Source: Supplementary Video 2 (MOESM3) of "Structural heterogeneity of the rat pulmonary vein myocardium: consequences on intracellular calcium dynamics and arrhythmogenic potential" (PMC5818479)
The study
The authors enzymatically isolate cardiomyocytes from the pulmonary veins, left atrium and left ventricle of adult male Wistar rats (3-4 months old). They examine the tubular membrane system, the positions of calcium channels and ryanodine receptors, and calcium signals inside the cells.

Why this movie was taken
It is one of three videos of calcium signals in single pulmonary vein cardiomyocytes, filmed in a central plane of the cell. The living cell is loaded with Fluo-4 AM, a calcium dye that gets brighter when cytoplasmic calcium rises. It is superfused with Tyrode's solution at 32 °C and paced by electrical field stimulation (1 Hz, 2 ms pulses). Single panel, fast confocal XYT imaging, shown in pseudo colour; the colour scale is not given, but black/blue is presumably low signal and red/yellow high. Acquired at 270-550 frames per second (exact rate for this cell not given), with playback slowed 20 times. Pixel size at acquisition 310 nm, so the frame is about 126 by 22 µm if not rescaled. No clock or scale bar is visible.

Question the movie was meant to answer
After an electrical stimulus, where and when does calcium change across the plane of the cell?

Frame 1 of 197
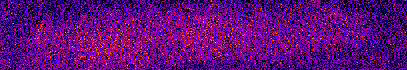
A single rat pulmonary vein cardiomyocyte, from the heart-muscle sleeve around the veins entering the left atrium, appears to be at or near diastolic rest, with its cytoplasmic calcium low. Fluo-4 gives a weak, grainy signal along the cell, somewhat stronger through its body and fading toward the margins and ends. That unevenness may reflect dye loading or cell thickness rather than calcium, and single-pixel flecks at this frame rate are mostly photon noise, so I cannot call any of them a calcium spark.

In heart muscle generally, each action potential opens L-type calcium channels, and the entering calcium triggers ryanodine receptors to release much more from the sarcoplasmic reticulum. SERCA then pumps calcium back into the store while sodium-calcium exchange expels the rest. Release starts wherever surface membrane meets the store. Ventricular myocytes carry that membrane inward through dense transverse tubules and release almost synchronously; many atrial myocytes have few tubules, so their edges fire first and calcium spreads inward more slowly.

Pulmonary vein cells could follow either pattern, or a patchy one set by their own tubules. The pacing stimulus tests this: does calcium rise across the interior at once, or from the edges or discrete sites? This frame provides an apparent resting baseline.

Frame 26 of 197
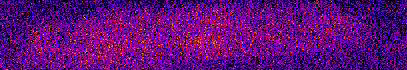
The myocyte is leaving rest very gradually: its cytoplasmic calcium begins a small, slow rise. Over roughly 45-93 ms, if every acquired frame is kept, Fluo-4 gains about a fifth along the whole cell while the space beyond the cell stays unchanged, which argues against brighter illumination. The gain is largest in the middle, in one patch near a margin and another deeper inside. So slow a rise could be store leak slightly outpacing SERCA and sodium-calcium exchange, or the first weak triggered release; no stimulus mark separates them.

The already bright patch in one half, a few micrometres across, hardly changes. It was bright without releasing much calcium, so it is probably dye-rich, thick, or a nucleus rather than an early release site.

In heart cells generally, a calcium spark spans about 2 µm and lasts tens of milliseconds. I see no such clear, persistent spot, though small sparks could be hidden in this noise.

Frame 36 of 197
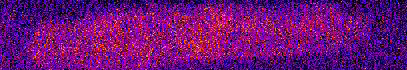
The myocyte's cytoplasmic calcium is now clearly rising: over roughly 18-37 ms, if every acquired frame is kept, Fluo-4 climbs steadily to about one and a half times its first level, and the space beyond the cell does not change. The rise is strongest in the middle and in the half that was already brighter, at its end and along one margin, but the dimmer half also takes part.

The pattern is patchy. The patch that was brightest at rest within the brighter half gains almost nothing while its neighbours climb, so the response does not simply follow the amount of dye. Early sites lie both near the margins and in the interior, with neither a complete bright rim nor a wave moving along the cell.

This could be the start of triggered release, with ryanodine receptor clusters joining at separate places, or a diastolic rise from store leak. A full triggered transient in rat heart muscle usually climbs much more steeply: rat ventricular cells paced at 1 Hz peak in about 40 ms (PMC6373492).

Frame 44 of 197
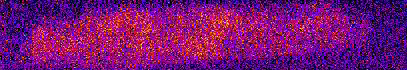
The myocyte's cytoplasmic calcium keeps climbing at a steady, moderate pace. Over roughly 15-30 ms, if no frames were dropped, Fluo-4 reaches nearly twice its first level, beyond the small flicker between neighbouring frames. The gain is largest along one margin of the brighter half, at that half's end and in the middle. The other half gains less, mainly in patches toward the same margin, and the area beyond the cell stays dark.

Two areas hold back: the patch that was brightest at rest, now becoming darker than its neighbours, and a zone along the opposite margin of the dimmer half, next to the middle. Ryanodine receptors are therefore probably recruited at separate sites, with calcium not yet reaching the gaps. Sparse tubules could leave such gaps; a nucleus could explain the first, because calcium must diffuse into it.

No complete rim moves inward and no wave runs lengthwise. Slow triggered release fits this patchiness at least as well as leak. The cell ends hold their position, so there is no visible shortening yet.

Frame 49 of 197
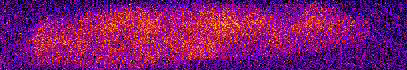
The myocyte's cytoplasmic calcium takes another step up, and the dimmer half now takes a larger part. Over about 9-19 ms, if no frames were dropped, Fluo-4 reaches about twice its first level. It is strongest in the middle and along one margin of the already brighter half, and it gains quickly in discrete patches along the same margin of the dimmer half, while the space beyond the cell stays dark.

The two lagging areas gain nothing: the formerly bright patch, now a dim pocket inside the brighter half, and the opposite margin of the dimmer half next to the middle. More dye at the bright sites cannot explain this, because the pocket began as one of the brightest places and is now overtaken.

This is probably triggered release with L-type calcium entry recruiting some ryanodine receptor clusters well before others, as uneven tubules would produce. Leak is not excluded. Bright areas reach from near the margins into the interior, with no complete rim. The cell shows no clear shortening.

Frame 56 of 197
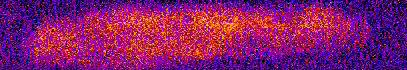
The myocyte's cytoplasmic calcium keeps rising steadily, and release now involves most of the cell. Over roughly 13-26 ms, if no frames were dropped, Fluo-4 strengthens through the middle, along the brighter half and at its end, and in the dimmer half mainly along one side, where earlier patches grow toward each other. The space beyond the cell stays dark.

Two gaps remain. A pocket several micrometres across inside the brighter half, which was bright at rest, still hardly responds, and the opposite margin of the dimmer half lags, most clearly beside the middle. The pocket suits a nucleus, which calcium enters by diffusion, or a stretch without tubules.

Release therefore outpaces SERCA and sodium-calcium exchange over much of the cell. A sustained, widespread rise makes a triggered transient more likely, with ryanodine receptor clusters recruited in a staggered way; without a stimulus mark, leak is not fully excluded. In the dimmer half, calcium rises at one margin before the depth beneath it, a local spread rather than a complete inward wave. The cell ends have not clearly shortened.

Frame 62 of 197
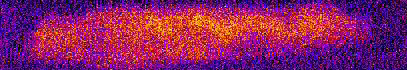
The myocyte's calcium now rises fastest in places that were late. Over about 11-22 ms, if no frames were dropped, Fluo-4 climbs steeply in the core of the dimmer half, filling between its earlier patches, and in a late patch in the middle, near one margin, whose neighbours on both sides were already bright. The earliest regions, at the brighter half's end and along its margin, gain little more. The space beyond the cell stays dark.

Two zones still do not respond: the pocket inside the brighter half and the opposite margin of the dimmer half beside the middle. That margin zone lies inside the cell's resting outline and keeps its faint signal, so it is probably cytoplasm or a nucleus that calcium has not reached, rather than empty space.

Calcium is thus probably spreading from early release sites, by diffusion and by triggering further ryanodine receptors, into areas with fewer tubules. This ordered, staggered recruitment favours slow triggered release over diffuse leak. No complete inward or lengthwise wave is visible, nor clear shortening.

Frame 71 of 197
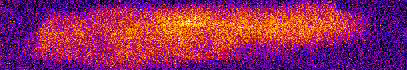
The myocyte's calcium rise now spreads more fully into the half that had lagged. Over roughly 16-33 ms, if no frames were dropped, Fluo-4 there strengthens into a nearly continuous band reaching the cell's end, while the initially brighter half gains little at its own end or along its early margin. A zone in the middle, several micrometres long and near one margin, rose later than its neighbours and becomes the strongest in the cell from about frame 67. It is broader than a typical spark, and could be stronger local release, a nucleus or dye-rich cytoplasm.

The lagging half's opposite margin stays dim but begins to respond beside the middle, as does the pocket in the brighter half. Buffers and store uptake can slow calcium moving through cytoplasm, and in heart cells without tubules the interior commonly lags the surface (PMC7164608), so tens of milliseconds over a few micrometres is plausible.

The end of the brighter half has drawn in by about 1 µm, to roughly 2 µm from its resting place. Calcium is probably reaching troponin and starting contraction, which favours a slow triggered transient. Calcium fills in from several sites rather than along one cell-wide front.

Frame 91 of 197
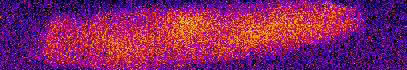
The myocyte reaches its cytoplasmic calcium peak and starts to recover while it contracts. Over about 36-74 ms, if no frames were dropped, Fluo-4 holds near its maximum until about frame 86, then falls modestly. The regions that rose first, the initially brighter half's margin and end, decline first as SERCA and sodium-calcium exchange outpace release there.

The late zones are still filling. Beside the middle, the once-lagging half's dim margin brightens by about half, and the pocket in the brighter half catches up with its surroundings. Both lie inside the cell, so their lag was a real delay in calcium arrival, from sparse tubules or, for the pocket, perhaps a nucleus. Farther toward the end, the dark strip is now outside the cell, because that half has shifted sideways by up to about 3 µm.

The initially brighter end draws inward by roughly 2 µm more, while the other moves less. Calcium bound to troponin probably drives this shortening, making a triggered transient the likeliest reading. The middle zone stands out as a rounded patch as its surroundings dim, which suits a nucleus, where calcium typically rises and clears later (PMC6373492).

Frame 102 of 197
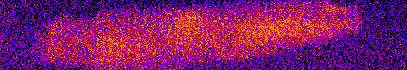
The myocyte is clearing calcium from most of its cytoplasm while still shortening slightly. Over about 20-41 ms, if no frames were dropped, Fluo-4 falls in the middle and in both halves, most in the regions that rose early. The late zones lag again: the once-lagging half's margin beside the middle hardly falls, and the former dark pocket in the brighter half holds at its own maximum, now standing out as a bright patch. Recovery therefore roughly follows the order of arrival. In rat ventricular cells SERCA does most of this work and sodium-calcium exchange a smaller share; the balance here is unknown.

The pocket was bright at rest, rose late, and now clears late. That sequence is what a nucleus shows in paced rat ventricular cells (PMC6373492), so a nucleus is now the better explanation, though nothing here labels one.

The middle patch dims but stays well above its neighbours, so it follows the transient and clears slowly. A second nucleus is possible. The end that shortened most draws in by a little more, as expected if contraction and relaxation lag calcium.

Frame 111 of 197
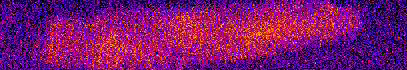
The myocyte continues to clear calcium from its cytoplasm and has not relaxed. Over about 16-33 ms, if no frames were dropped, Fluo-4 falls by roughly a tenth along both halves and slightly more in the middle, and no recovery front crosses the cell. A gradual, cell-wide fall fits SERCA working along the whole store, with sodium-calcium exchange assisting.

The two rounded patches still lag. The middle one stays about a third brighter than its neighbours, and the one in the initially brighter half has just begun to fall and stands out about as strongly. Both keep calcium longer than the surrounding cytoplasm, which suits nuclei clearing by diffusion, although dye-rich or slowly pumping cytoplasm could do the same.

Both cell ends stay drawn in, close to the greatest shortening so far, about 7 µm in all from a resting length near 105 µm. The myofilaments therefore still hold tension, as expected when relaxation trails calcium removal.

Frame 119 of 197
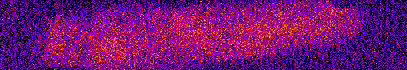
The myocyte keeps lowering its cytoplasmic calcium, with no sign yet of re-lengthening. Over about 15-30 ms, if no frames were dropped, Fluo-4 falls steadily through both halves and the middle, while the space beyond the cell stays dark. Neither the margins nor an end clearly leads, so calcium is probably being taken up throughout the interior, as a store with SERCA along its length would do. Dye bleaching could add a little to the fall, but it would not explain the earlier rise.

The middle patch and the patch in the initially brighter half each remain about a third brighter than their neighbours. The second was bright at rest, rose last and is falling late; extra dye alone would not delay its rise, so a nucleus remains the likelier reading.

Both ends hold their drawn-in positions within the blur, so calcium probably still supports some crossbridge tension, or relaxation simply lags.

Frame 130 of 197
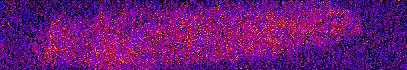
The myocyte starts to relax while its cytoplasmic calcium keeps falling. Over about 20-41 ms, if no frames were dropped, Fluo-4 falls by roughly a seventh through both halves and the middle, and no recovery front appears, so distributed removal continues, with SERCA working against an ever lower calcium level.

Both ends seem to edge outward by about half a micrometre each, close to the blur, so this remains tentative. If real, calcium is leaving troponin, fewer crossbridges are forming, and elastic recoil, partly from titin, is re-lengthening the cell. Such recoil well after the calcium peak would fit the usual lag of relaxation behind calcium removal.

The middle patch loses some of its contrast, while the patch in the initially brighter half stands out more than before as its surroundings clear. That one therefore keeps calcium longest, in line with a slowly emptying nucleus.

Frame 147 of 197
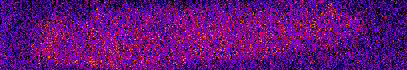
The myocyte brings its cytoplasmic calcium down toward diastolic levels along its whole length and goes on relaxing. Over about 31-63 ms, if no frames were dropped, Fluo-4 falls by about a fifth through the middle and both halves, and no local or travelling release interrupts it. About 110-225 ms have passed since the plateau ended near frame 86, so this tail is long. As calcium drops, SERCA and sodium-calcium exchange have less to work on, and calcium coming off troponin and the dye itself probably slows the tail further.

The middle patch and the one in the initially brighter half are both fainter but still stand about a third above their neighbours, so calcium there has not yet equalized if these are nuclei.

The end that shortened most moves outward by roughly 1 µm and the opposite end by about half that, continuing the relaxation suspected at frame 130 as calcium leaves troponin and the cell recoils.

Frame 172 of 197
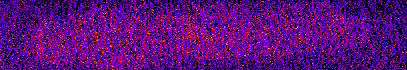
The myocyte reaches roughly diastolic calcium and re-lengthens clearly. Over about 45-93 ms, if no frames were dropped, Fluo-4 falls by about a quarter through both halves, with no new release wave, and is now slightly below its level in the first frames. The cell may have begun this record with some calcium still left from the previous beat, or the dye may have bleached a little; the fall itself still fits SERCA and sodium-calcium exchange slowly outpacing leak and calcium coming off buffers.

The end of the initially brighter half, which shortened most, moves outward by about 2 µm, and the opposite end by about half a micrometre. With less calcium on troponin, fewer crossbridges hold the cell short and elastic recoil lengthens it.

The two rounded patches persist faintly and lose contrast, as expected if late compartments are equalizing with the cytoplasm. A bright streak near the initially brighter end at frame 164 fades within a frame or so and is no stronger than other noise, so I do not call it a spark.

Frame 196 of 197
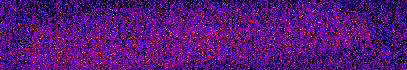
The myocyte settles at low calcium and nearly completes its relaxation. Over about 44-89 ms, if no frames were dropped, Fluo-4 drifts down slowly and then flattens, ending about a quarter below its first level; residual calcium at the start or slight bleaching could explain that difference. No region releases calcium again, so removal by SERCA and sodium-calcium exchange is probably nearing balance with leak. Both ends return to within about 1 µm of where they began, and the lateral margin beside the once-lagging half has also returned, undoing the contraction-related shift.

The whole record lasts roughly 360-725 ms, less than the 1 s pacing interval, so one beat without a second release is expected. A single rise and fall with matching shortening and re-lengthening favours a triggered transient over leak. Calcium rose first at several separate sites, some at the margins and some inside, and filled the areas between them over tens of milliseconds. That suggests release sites inside the cell too, perhaps at an irregular set of tubules, with gaps where calcium arrived late.

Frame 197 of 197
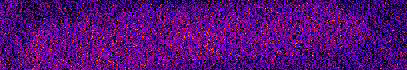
The myocyte stays at or near diastolic rest, and nothing measurable happens in this last step. One frame lasts only about 2-4 ms at the stated rates. The small differences in Fluo-4 through the middle and at the once-lagging half's end are no larger than the flicker between neighbouring frames, so they show neither new release nor further removal. Both ends hold their positions within the blur. SERCA and sodium-calcium exchange are therefore probably near balance with leak, leaving the store to stay loaded until the next pulse, which falls outside this record.

One beat in one plane cannot tell whether the early interior sites sit at tubules or receive calcium from just above or below the plane. Averaging several beats and staining tubules in the same cell would test it.

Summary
In heart muscle generally, an action potential opens L-type calcium channels, and the entering calcium triggers ryanodine receptors to release the store. SERCA and sodium-calcium exchange then lower calcium again. This pulmonary vein myocyte shows one probable triggered cycle. All times run from frame 1 and assume no dropped frames, because the stimulus is unmarked. Fluo-4 starts low, creeps up by about a fifth by frame 26 (45-95 ms), then climbs steadily, doubling by about frame 49 (90-175 ms). It peaks at about frames 71-77, nearly three times its first level, and holds near that until about frame 86 (155-315 ms). Early regions then clear first and late ones last. The cell shortens by about 7 µm of roughly 105 µm, most at frames 105-115, well after the calcium peak, as expected if relaxation lags calcium. It re-lengthens from about frame 120-130, mostly at the initially brighter end, and is within about 1 µm of its starting length by the end (355-725 ms). Fluo-4 finishes about a quarter below its first level, from residual calcium at the start or slight bleaching.

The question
This movie answers it well for place and order, but not for delay after the pulse. Calcium rises first at several separate sites: the initially brighter half's end and one margin, and two patches in the middle, one of them interior. These reach half of their rise at about frames 38-43. Patches along the same margin of the other half follow at about frame 47, and its core at about 57. Two zones come last, at about frames 67-75: a pocket inside the brighter half, and the opposite margin of the other half beside the middle. From first to last, the half-rise is spread over roughly 35 frames (65-130 ms). Calcium therefore neither rises at once nor moves in as one complete ring; it starts at a patchwork of sites and fills between them, locally crossing the cell from one margin to the other. Of the paper's companion movies, the cell labelled I-shaped rises everywhere within a few frames, and the U-shaped one rises at both edges first, so this cell is a distinct, mixed pattern. Irregular tubules would explain it, but they are not stained here. Part of one margin lies beyond the frame.

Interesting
First, the late zone at the once-lagging half's margin lies inside the cell, is not especially bright at rest, and reaches half-rise more than 20 frames after the facing margin (roughly 40-85 ms). A gap in the tubules is the simplest explanation; a nucleus is possible. Moderate confidence. In sheep, pulmonary vein cells have fewer tubules and slower calcium rises than atrial appendage cells (PMC9916916). Test: map local timing over averaged beats, then stain tubules, calcium channels and ryanodine receptors in the same cell.

Second, the pocket in the brighter half is bright at rest, rises last, peaks near frame 97 and clears late. Nuclei in paced rat ventricular cells behave this way, with a delayed rise and slow decay (PMC6373492). Moderate confidence. The patch in the middle also rises and clears later than its neighbours, but becomes the brightest place in the cell; low to moderate confidence that it is a nucleus. Test: add a live nuclear stain.

Third, the whole-cell rise takes about 50 frames from frame 26 to the peak (roughly 90-185 ms), against about 40 ms to peak in rat ventricular cytoplasm at 1 Hz (PMC6373492). Staggered recruitment accounts for part of this, but even early sites climb slowly. Moderate confidence, since the frame rate is only bracketed. Test: record stimulus-marked transients with membrane voltage, and block contraction to remove motion.

